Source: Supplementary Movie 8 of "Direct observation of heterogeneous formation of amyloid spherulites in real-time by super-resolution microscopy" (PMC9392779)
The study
The authors heat purified human insulin in acid and salt so that it forms amyloid aggregates, including spherulites (micrometre-sized, core-shell aggregates). There are no cells. About 1 in 10,000 insulins carries Alexa Fluor 647. Each labelled insulin that binds to an aggregate on the poly-L-lysine glass gives a spot under TIRF, which is located precisely and then bleaches. The method is called REPLOM.

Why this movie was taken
It is an analysis movie following one aggregate; it shows computed plots, not raw camera images. The panels are not labelled; our reading from the methods is: top left, located spots (black) over a yellow-to-red map, probably fitted density; top middle, the minimum spanning tree linking the spots; top right, the area counted as aggregate (yellow on purple); bottom, that area against frame number (0-300). Top axes are probably in nm; the size axis says pixels. Frames in these experiments were generally 20-40 s apart. The temperature (45, 37 or 32 °C) is not given for this movie.

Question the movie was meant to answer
How do the shape and measured area of a single insulin aggregate change over time?

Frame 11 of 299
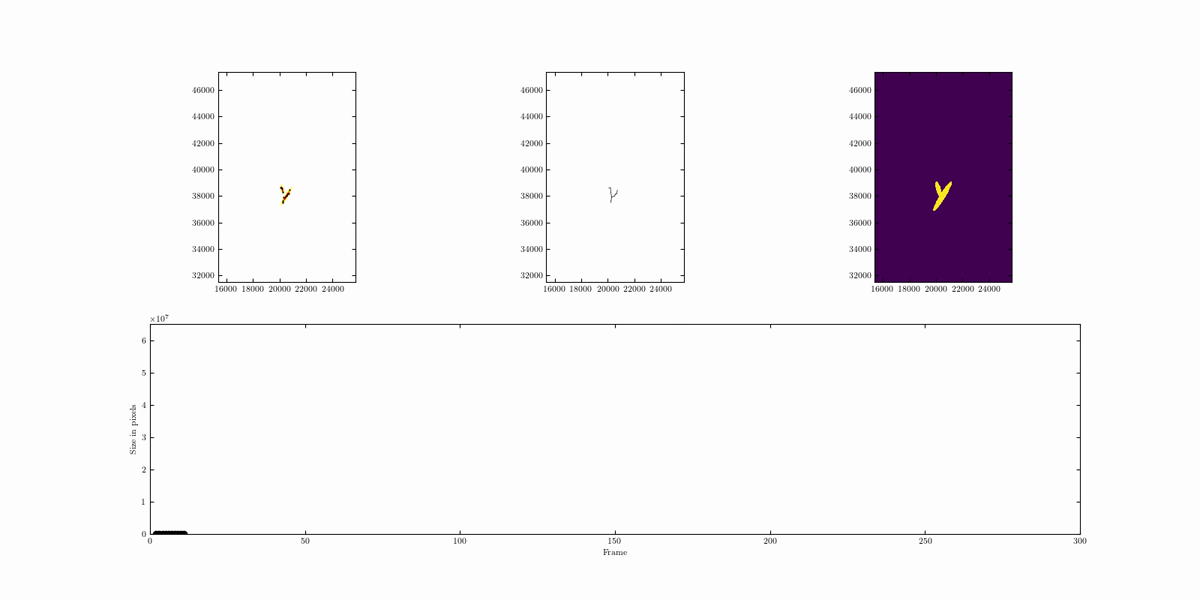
Human insulin is aggregating here outside cells. This small two-chain hormone is stored as zinc hexamers, but acid favours monomers, and heat partly unfolds them. From other work, such monomers nucleate slowly into cross-beta amyloid; fibril ends then template further monomers, and existing aggregate surfaces can seed new fibrils. In spherulites, growth surrounds a dense core with a fibrillar shell. The experiment asks how one aggregate adds material, and whether it does so equally in all directions. Only about one insulin in 10,000 is labelled, so each Alexa Fluor 647 spot samples a much larger unlabelled population; because spots bleach after being located, the accumulating map mainly records where new insulin binds.

At frame 11 the aggregate is already nucleated but still small. Its located insulins form a Y-shaped cluster only about 1.2 µm long if the axes are in nm, with two arms meeting in a stem; the counted outline drawn around them is nearly twice as long, about 2.2 µm. Its measured area is nearly zero on the plotted scale and looks flat so far, although slow growth would be hidden at this scale. The Y may be an early branched or anisotropic seed, but with so few spots, the tree joining them could impose arms on a more compact aggregate. No core or shell can be distinguished yet.

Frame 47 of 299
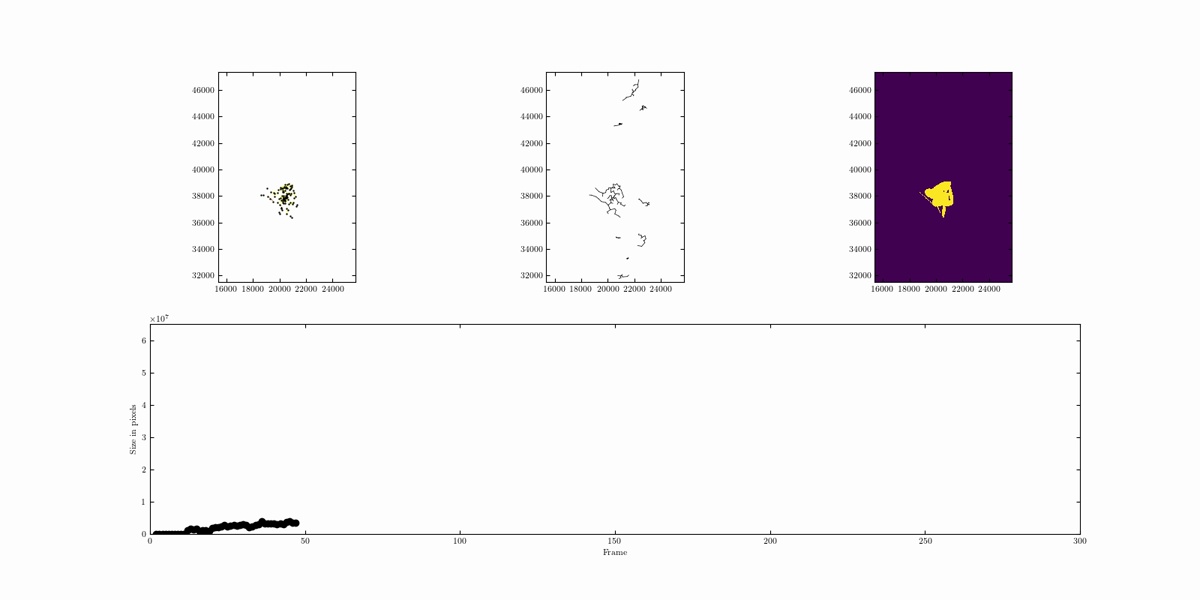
The aggregate is now recruiting insulin around most of its perimeter, probably because fibril ends and side surfaces there offer many binding sites. New spots fill the gap between the early arms and spread beyond them, making a patch about 2-3 µm across with sparse outer branches. This weakens the earlier Y-shaped seed reading: the Y probably reflected too few labelled insulins. Outgrowth is still uneven, first to one side and later as a downward projection, but sparse sampling could produce this too.

Measured area rises from near zero to about 0.35 × 10⁷, with jumps near frames 12 and 20 and then a slow, noisy climb. The small dips probably come from redrawing the outline rather than insulin loss.

From about frame 24, small separate trees appear several µm away, first above and at the lower right and by frame 47 below as well, all outside the counted area. They may be new nuclei or insulin stuck to the glass; nothing yet links them to this aggregate. A core and shell remain indistinguishable.

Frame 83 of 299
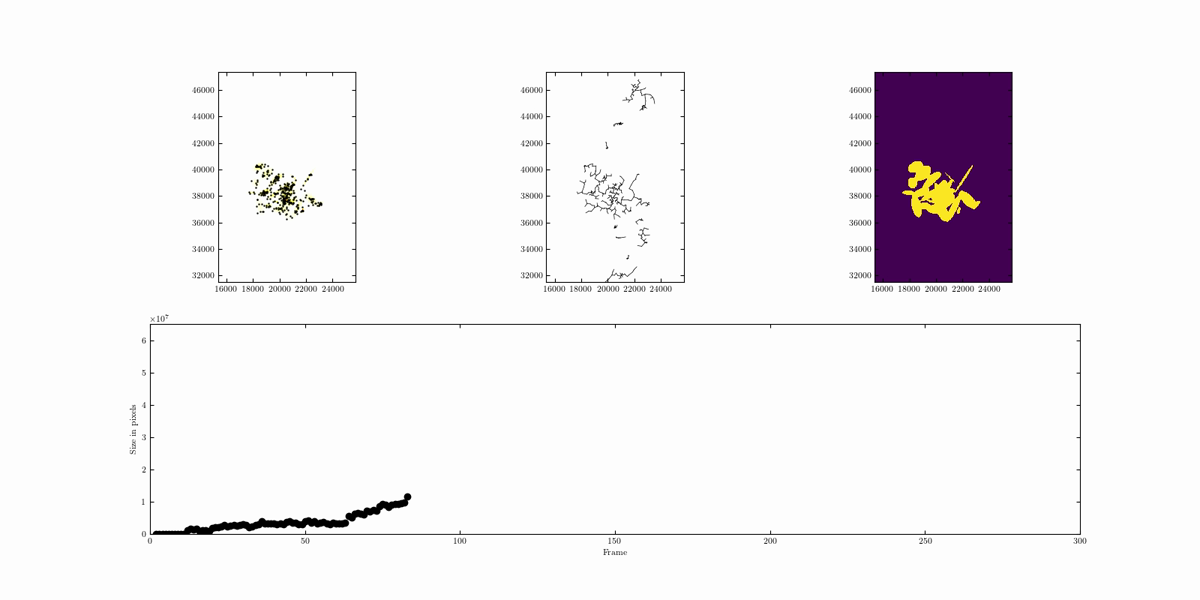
The aggregate passes from near-stalled to faster spreading, probably as fibrils branch outward and expose fresh ends and surfaces for insulin to bind. Its measured area stays near 0.35 × 10⁷ until about frame 63, jumps at 64, then climbs to about 1.15 × 10⁷.

The plateau was not a true pause: new spots were already binding up and to the left, some in trees not yet counted. Their inclusion by frame 65 probably produced the jump, so its sharpness partly reflects the linking rule. Insulin then fills in the left flank, and by frame 83 the counted aggregate extends rightward, spanning about 6 µm across but under 5 µm from top to bottom.

That rightward lobe takes in one small tree that earlier seemed separate, so at least that one now links to the aggregate; whether it was an outgrowth or an independent nucleus that merged is unclear. The tree far above also gains spots, favouring a second growing aggregate over stray insulin.

Spots are densest centrally, but older regions have sampled longer, so this is not yet proof of a core.

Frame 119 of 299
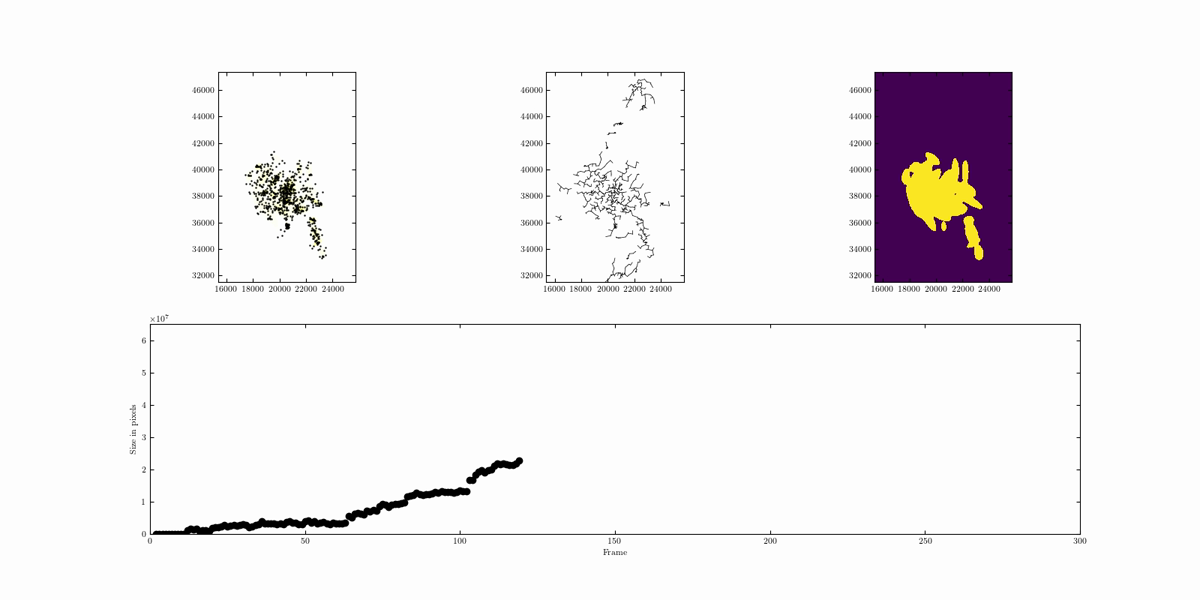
The aggregate is now filling in its flanks and becoming a more compact, rounded body, as new insulin binds between earlier branches. Around frame 107 the left-side gaps close, and by frame 119 the body spans about 5-6 µm. This looks more even in all directions than before, probably because fibrils branch on many sides, although denser sampling also smooths the outline.

Measured area levels off near 1.3 × 10⁷ by about frame 90, jumps at 103, and reaches about 2.3 × 10⁷. As at frame 64, part of the jump is probably linking: a roughly 3 µm tail at lower right is newly counted, yet its separate tree was already gaining spots. The tail may be a directional outgrowth or a neighbouring aggregate that grew close; its counted area stays largely detached from the body.

The tight clump just below the body may be one site located repeatedly. The centre remains densest, but a core-shell boundary is still unproven.

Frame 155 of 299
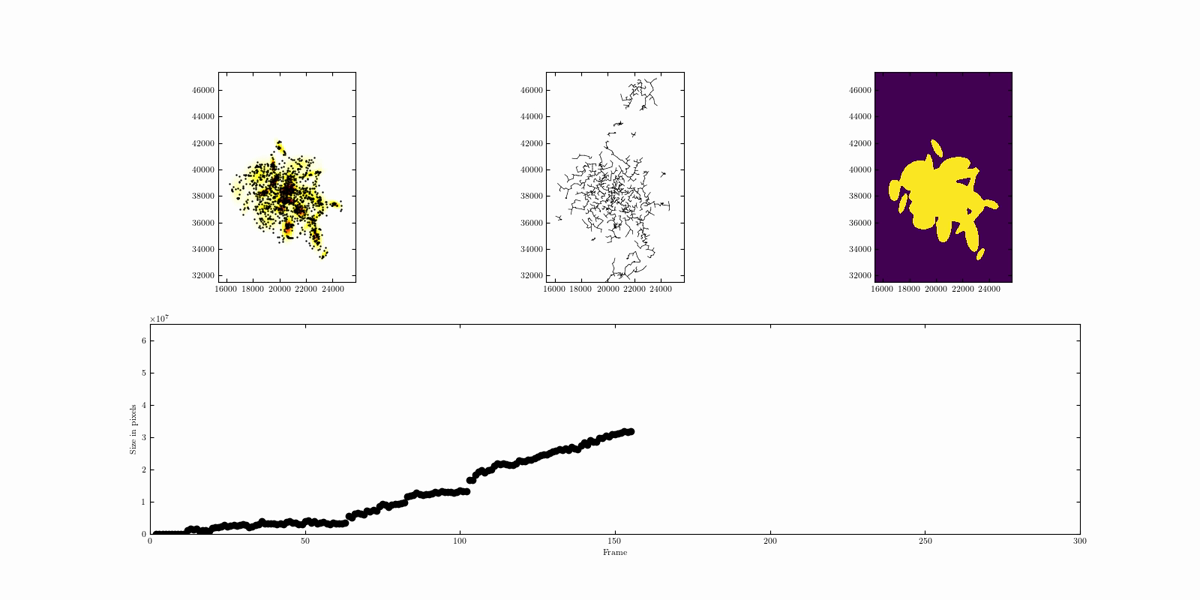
The aggregate has settled into steady outward growth, probably because it now has many fibril ends and branch sites around its rim, so no single new outgrowth dominates. Its measured area climbs from about 2.3 to 3.2 × 10⁷ with only small wobbles, unlike the earlier jumps. If the area is in nm², that equals roughly 0.5 µm of added radius, too short a stretch to tell a constant-speed front from a slowing one.

New insulin extends the left, upper and lower margins. The small right-hand tree is counted by frame 131 and the left-hand one by frame 143, yet neither causes a large jump. The tail hardly lengthens while the body widens toward it, which weakens continuing directional outgrowth as its explanation.

The clump below the body is now enclosed by the lower margin. Insulin also keeps binding inside the body, so growth is not confined to the rim; a core-shell boundary remains unproven.

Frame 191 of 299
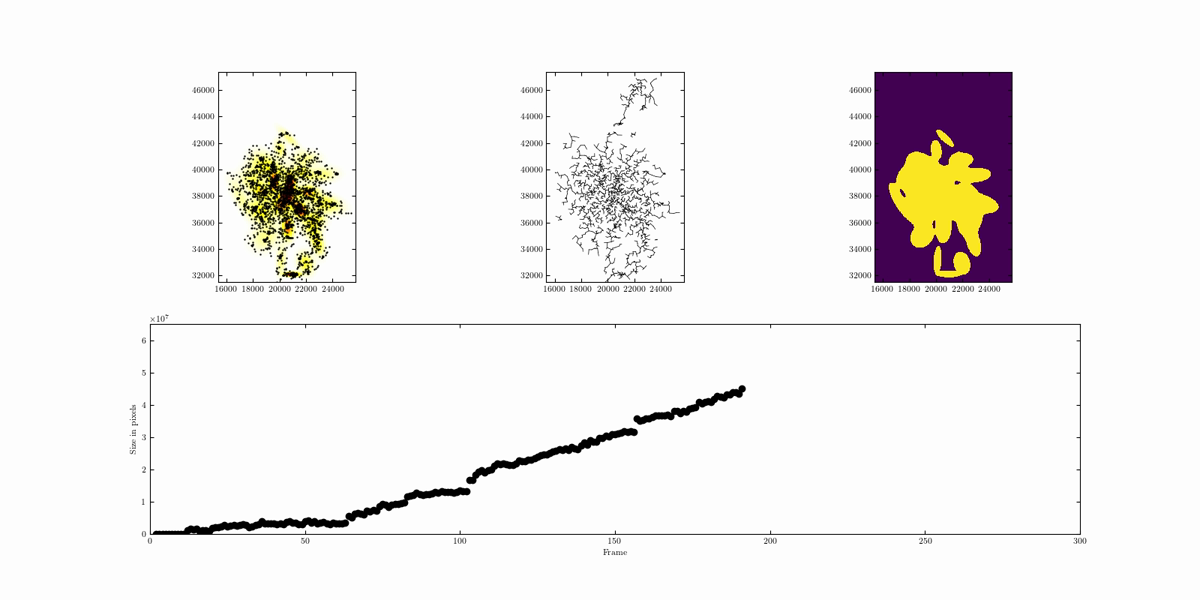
The aggregate keeps adding insulin around most of its margin, while its measurement begins to take in what may be a neighbour. Area jumps near frame 157, from about 3.2 to 3.6 × 10⁷, when a tree below the body is first counted. That tree was already there at frame 155, so the step reflects linking, not a growth burst. Its counted area stays separated from the body and reaches the plot's lower edge, favouring a second aggregate, although a thinly labelled bridge is possible.

Area then climbs to about 4.5 × 10⁷, at nearly the pre-jump rate. If the body were a disc, steady area gain would mean a slightly slowing edge, but noise and the added tree make this tentative.

The lower-right tail has fused with the widening body. Outline lobes change from frame to frame, so they are probably not stable branches. Spots also extend upward toward the distant tree, still uncounted. The centre grows denser, without a clear core-shell boundary.

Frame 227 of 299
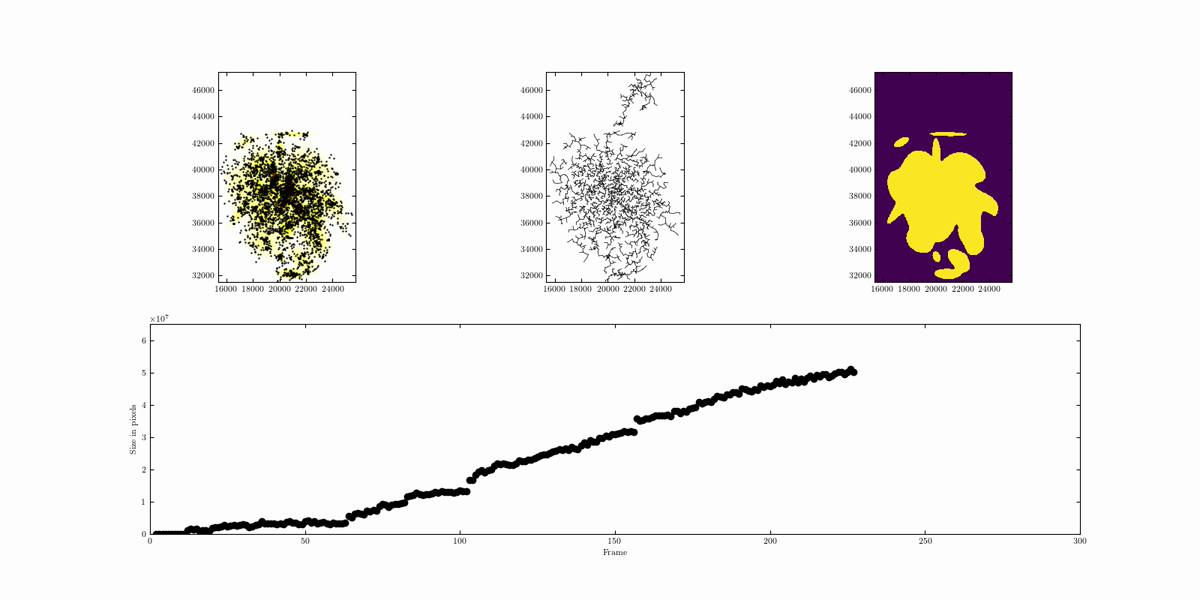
The aggregate is still capturing insulin briskly, but its outward spread is slowing. Measured area rises only from about 4.5 to 5.05 × 10⁷, roughly 60% of the previous interval's steady rate and without a large jump. If the area is in nm² and the aggregate is treated as a disc, its radius gains about 0.2 µm, against about 0.4 µm before, which strengthens the earlier hint of a slowing edge. Yet the tree of located insulins thickens faster than before: its density implies roughly 35 new spots per frame, against about 27 in the previous interval. The aggregate therefore seems to be densifying rather than starving, so falling supply of free insulin is the less likely cause, unless repeated sightings of unbleached dyes inflate the count. Crowding of fibril ends at the rim, or growth upward beyond the thin TIRF layer, fits better, but neither is shown.

New insulin also fills the notches and inner gaps at the upper right and left, making the body more compact. Thin projections and links to the lower neighbour come and go, so neither stable spikes nor a lasting merger is shown. The darkest density patches fade while their spots remain, probably through rescaling rather than insulin loss. The core-shell boundary stays unresolved.

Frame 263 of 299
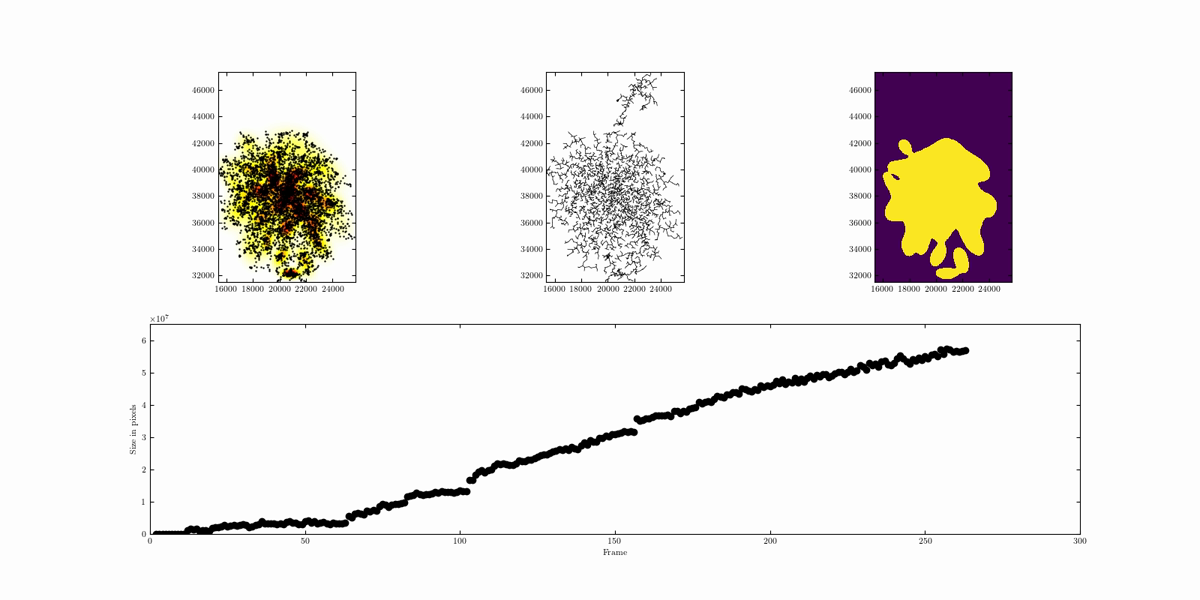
The aggregate is still recruiting insulin, and its spread has not slowed further. Measured area rises from about 5.05 to 5.7 × 10⁷, much as in the previous interval; on the same disc approximation, that adds about 0.25 µm of radius. Small differences are within the noise, since the area peaks near frame 242 and falls by about 0.3 × 10⁷ within a few frames. The earlier slowdown therefore looks more like a step to a lower, fairly steady rate than a progressive stall. New located insulins also keep arriving, at an estimated 40 or so per frame, so near-exhaustion of the supply is unlikely; crowding at the rim or upward growth still fits.

Insulin keeps binding within the body and along its margin, and the upper edge becomes a broader dome. The lower neighbour is joined to the body in somewhat more than half of the frames, more often than before, but the link keeps breaking and is open again at 263, so a merger remains unproven. The distant upper tree nearly reaches the body but is still uncounted. The density map's dark patches come and go between frames, supporting rescaling and giving no reliable core boundary.

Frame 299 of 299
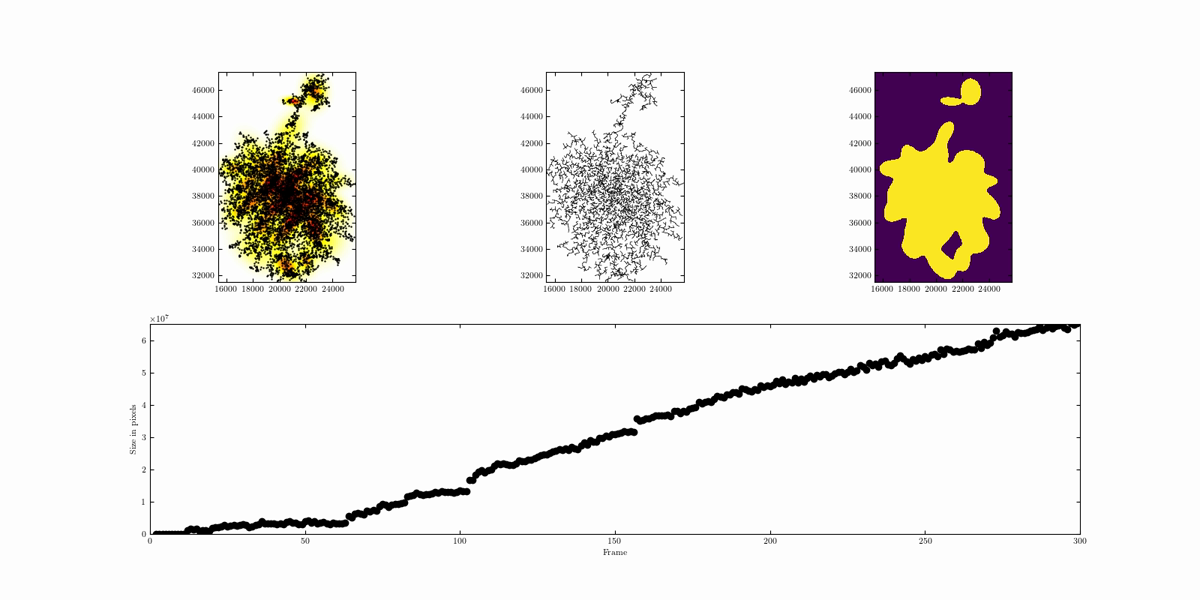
The aggregate has almost stopped widening, yet it goes on filling with insulin, while its counted area has absorbed the distant upper tree. Measured area rises from about 5.7 to 6.5 × 10⁷, but the tree and strand enter the count in a step near frame 272 and account for about half of that gain. Without them, the body gains area at no more than half its previous rate, which revives progressive slowing over my steady lower rate. The flat end of the curve is probably real, because the outline itself also barely grows over the last frames. Located insulins, by contrast, still accumulate at nearly the previous rate, about half of them in the inner body. Simple depletion of free insulin would be expected to slow both, so crowding at the rim, internal branching or upward growth is more likely, unless unbleached dyes are being located again.

The strand between tree and body connects and breaks repeatedly, bridging all the way only around frames 278-279, so linking rather than proven fusion explains the step. The lower neighbour looks more convincingly joined: it touches the body throughout the interval, though at times only narrowly, and from about frame 284 it usually does so on two sides around an unfilled gap, probably as insulin fills the space between them.

Overall, a slow start gave way to roughly linear and then slowing area gain, not the accelerating gain expected of a constant-speed circular front. A core-shell boundary was never resolved.

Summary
Acid- and heat-destabilised insulin joins amyloid by docking onto fibril ends, and existing surfaces can seed new fibrils (known from other work). Rare labelled insulins here record where molecules bind to one aggregate. At 20-40 s per frame, the movie covers roughly 1.7-3.3 hours. At frame 11 the aggregate was already nucleated, and its few spots formed a Y about 1.2 µm long. Until about frame 63 its measured area stayed near or below about 0.4 × 10⁷, although insulin was binding beyond the counted outline. From frame 64 the area climbed, first by uneven outgrowth to the left and right (frame 83), then with flanks filling into a more rounded body (frames 107-155). Growth was steady to about frame 191 (4.5 × 10⁷), then slower, ending near 6.5 × 10⁷ with a body roughly 9 µm wide. Located insulins did not slow in step: their estimated gain rose from about 27 per frame before frame 191 to nearly 40 by the end. The aggregate was therefore densifying as its outline stalled, which favours crowding, internal branching or growth above the TIRF layer over simple depletion. Small trees below and above were counted from about frames 157 and 272.

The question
The movie answers this partly. The aggregate's area clearly increases: almost flat to frame 63, roughly linear overall to about 191, then slower, with the body nearly static in outline by the end (frames 83, 155, 227, 299). Its shape changes from a small, irregular cluster (11, 83) to a broad, lobed but fairly rounded body (227, 299). Early spread is therefore uneven and later spread more even, but sparse labelling could exaggerate the early asymmetry. Other insulin work separates dense, radially grown aggregates from sparse, elongated ones (PMC10897458); this body ends closer to the radial type, whereas the aggregates in Supplementary Movies 5 and 7 stay elongated. Steps near 64, 103, 157 and 272 largely reflect newly linked spots rather than bursts of growth. The plotted area matches the outline measured in squared axis units, and a companion plot (Supplementary Movie 9) briefly labels size in nm², so nm² is likely here too. One aggregate, at an unknown temperature, cannot establish a growth law or a core-shell structure.

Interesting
1. Separate trees above and below the body gain insulin before being counted, the upper one from about frame 24, and a spot-lined strand later reaches toward it (227, 299). The lower one joins the body intermittently, then throughout the last interval. They may be independent nuclei or seeded by this aggregate. I am fairly sure they grow, unsure of their origin. Test: compare their spacing with random nucleation across many fields, and image the strand by electron microscopy.

2. Insulin keeps binding throughout the interior, at an estimated 15-25 located molecules per frame within 3 µm of the centre (155-299). This could mean internal branching, filling of pores or upward thickening; dye blinking could add repeats. I am moderately confident. Test: three-dimensional localisation, with a second dye added late and blinking controls.

3. The aggregate spreads more slowly after about frame 191 while located insulins keep accumulating. I am fairly confident of the slowing and moderately confident that the free supply is not running out. Test: add fresh insulin late, measure free monomer, and follow area and binding rate together for the body alone. Unchanged spreading after fresh insulin would favour crowding or upward growth; recovery would favour depletion.

